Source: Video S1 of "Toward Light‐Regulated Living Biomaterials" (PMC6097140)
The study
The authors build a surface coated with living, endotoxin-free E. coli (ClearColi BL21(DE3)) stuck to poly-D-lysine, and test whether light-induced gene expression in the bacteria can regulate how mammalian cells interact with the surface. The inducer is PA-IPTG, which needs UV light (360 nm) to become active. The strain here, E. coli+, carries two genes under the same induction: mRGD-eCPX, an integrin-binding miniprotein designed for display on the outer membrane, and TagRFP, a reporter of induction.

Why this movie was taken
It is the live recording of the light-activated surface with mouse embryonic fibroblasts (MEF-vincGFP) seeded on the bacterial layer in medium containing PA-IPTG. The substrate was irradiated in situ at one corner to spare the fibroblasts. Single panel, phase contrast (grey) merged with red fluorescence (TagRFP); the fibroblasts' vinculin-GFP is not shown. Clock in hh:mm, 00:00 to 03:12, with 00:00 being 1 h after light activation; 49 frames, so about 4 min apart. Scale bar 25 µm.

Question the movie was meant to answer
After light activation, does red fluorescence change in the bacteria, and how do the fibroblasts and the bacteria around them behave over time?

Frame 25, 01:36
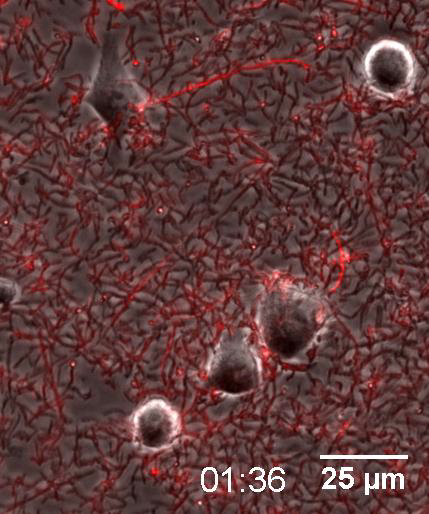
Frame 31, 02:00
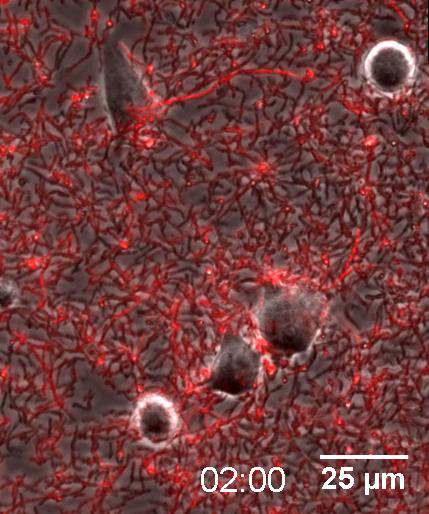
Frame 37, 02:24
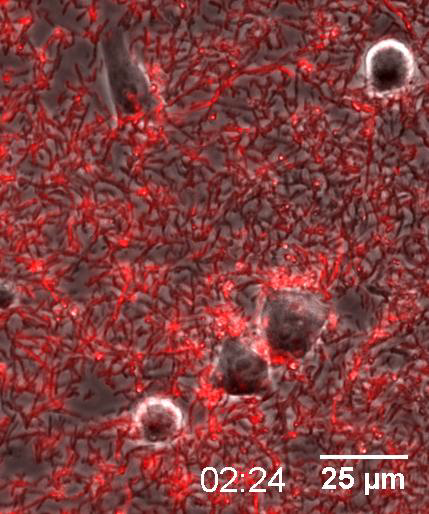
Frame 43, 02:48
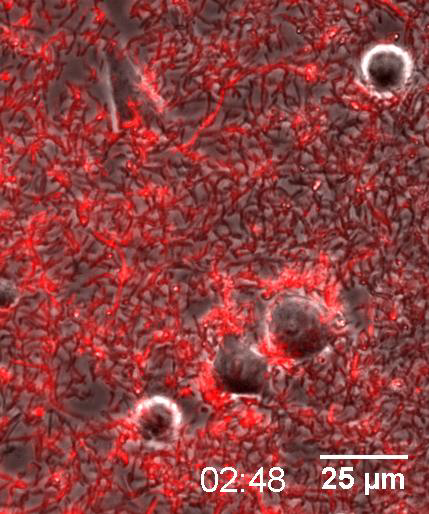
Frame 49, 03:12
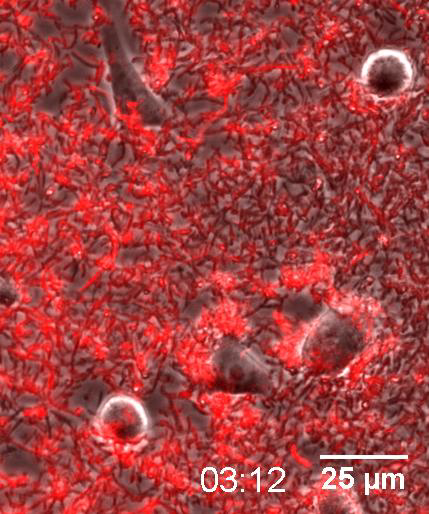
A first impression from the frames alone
Fibroblasts leave bare footprints, so their adhesion may be to the poly-D-lysine/serum surface rather than to mRGD bacteria. Seen: when the right cell moves off (02:52-03:12), the ground it covered is a nearly bacterium-free patch, bordered by the bacterial rim it had gathered. The lower left cell, which never spread, also leaves sparse ground on the side it came from. The carpet under these places was dense at 00:00. Inference: the cells displaced bacteria from beneath themselves, so the basal membrane may have rested on exposed polycation and adsorbed serum protein. Bacteria, and so mRGD, would then have been present mainly at the rim. That would change how spreading on this material is read, because the ligand-bearing layer may be removed from the adhesive interface.

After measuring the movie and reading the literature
One small bare spot behind a fibroblast
Of four places that fibroblasts moved off in this movie, one shows a small clearly bare spot in the bacterial layer, and rods were seen on that spot as the cell left, so the movie cannot show that cells had been standing on bacterium-free ground.

What cannot be tested comes first. The claim concerns what lies beneath the basal membrane, and this movie has neither vinculin nor an optical section. It can only show the ground after a cell leaves.

Three cells moved off four sites. One site shows a clear bare spot. Behind the right cell, in frames 48-49, a smooth patch is as empty as a natural gap in the carpet (0.10-0.17 occupied). It covers only 10-15 um2, and its largest empty disc is no larger than gaps elsewhere. The lower-left cell leaves thinned ground with filaments, and the large gap to its left was there from the start. The top-left flank is ambiguous, having been sparse at frame 1. When the right cell first shifted, before spreading, the ground it left held at least as many rods as the open field (0.39-0.47 against 0.35-0.38). A general bare footprint is therefore not supported. Thinning at the two late sites is real by most measures (0.77 and 0.72 against 0.95; dark rods 0.23 and 0.27 against 0.31), but not by red alone, and the masks were drawn after the fact.

Timing at the one bare spot matters. Rods are seen there in frames 46-47 and are gone by 48. This resembles loss at departure, although rods may have moved in from the rim once the edge passed. A gap also opens beside the same cell, mostly outside its edge, between frames 25 and 37. Pulling by the cell is the likeliest cause (65%). It is inferred. Growth around a sheltered patch seemed attractive, but contrast-scaled coverage hardly rises before frame 30, and IPTG holds growth back in Fig S1d, so I give it little weight.

The source paper already reports the pulling, with bacteria gathered around and under cells. Its pictures speak against ligand at the rim only: rods lie within or under E. coli+ cells in Fig 3b, S3a and S4b. They also keep a milder idea alive. Many vinculin streaks in Fig 3d lie between rods, and cells on the scrambled strain can spread on rod-poor ground (Fig 3c, S4e,f) in serum-containing medium.

So mixed adhesion is plausible and undiscussed, but this footprint is one event and is not evidence for it. The nearest opened paper is the source itself; what remains is a missing control, of modest interest.

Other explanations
1) The cell cleared its underside early and gripped exposed PDL/serum (about 20% as the main basis of attachment here). For: bare core at site 1; thinned ground by every measure except red alone; culture medium with 10% serum; on E. coli-, Fig 3c and S4e,f show spread cells with peripheral vinculin on rod-poor ground; in Fig 3d many vinculin streaks lie between rods. Against: site 3 not bare; E. coli+ rods within or under cell areas in Fig 3b, S3a, S4b, so not rim only; some vinculin flanks rods in Fig 3d.
2) Growth shadow or pre-existing sparse ground (about 12%). For: strict bare fraction 0.25 falls to 0.01, though this measure is contrast-sensitive; site 4 was sparse at f1. Against: a check and S1d as above; does not explain the smooth core.
3) Phase halo or focus artefact (about 3%): core stays smooth over two frames and matches natural gaps.

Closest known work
Nearest opened: PMC6097140 (the source), same system, same pulling of bacteria off the surface. Left over: one unreported bare spot, and the undiscussed question of adhesion to exposed PDL/serum. PMC4763179 (passages opened): stem cells on L. lactis displaying fibronectin; the bacterial layer detaches from glass and serum was limited to 1% or none; no cell-driven clearing in passages read. PMC3172284 (passages opened): osteoblast-like cells with adhering bacteria; no footprint in passages read. PMC5109487, PMC11005741: search abstracts only, integrin force without bacteria. Searches in checks found no report of such footprints; limited to titles and abstracts.

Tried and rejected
Growth shadow as a main cause: weakened by contrast-scaled and dark-only measures and S1d; the unscaled rise 0.32 to 0.77 is inflated by display contrast and red. General bare footprint: rejected, 1 of 4 sites. Gap left of lower-left cell as footprint: present at f1. Red alone: no clear deficit. Strict mask inside cells: false bare areas, not used. Core values in f1-46: contaminated by cell and halo. Panels for site 3 in a check were partly blank by a plotting slip; its numbers and four images stand.

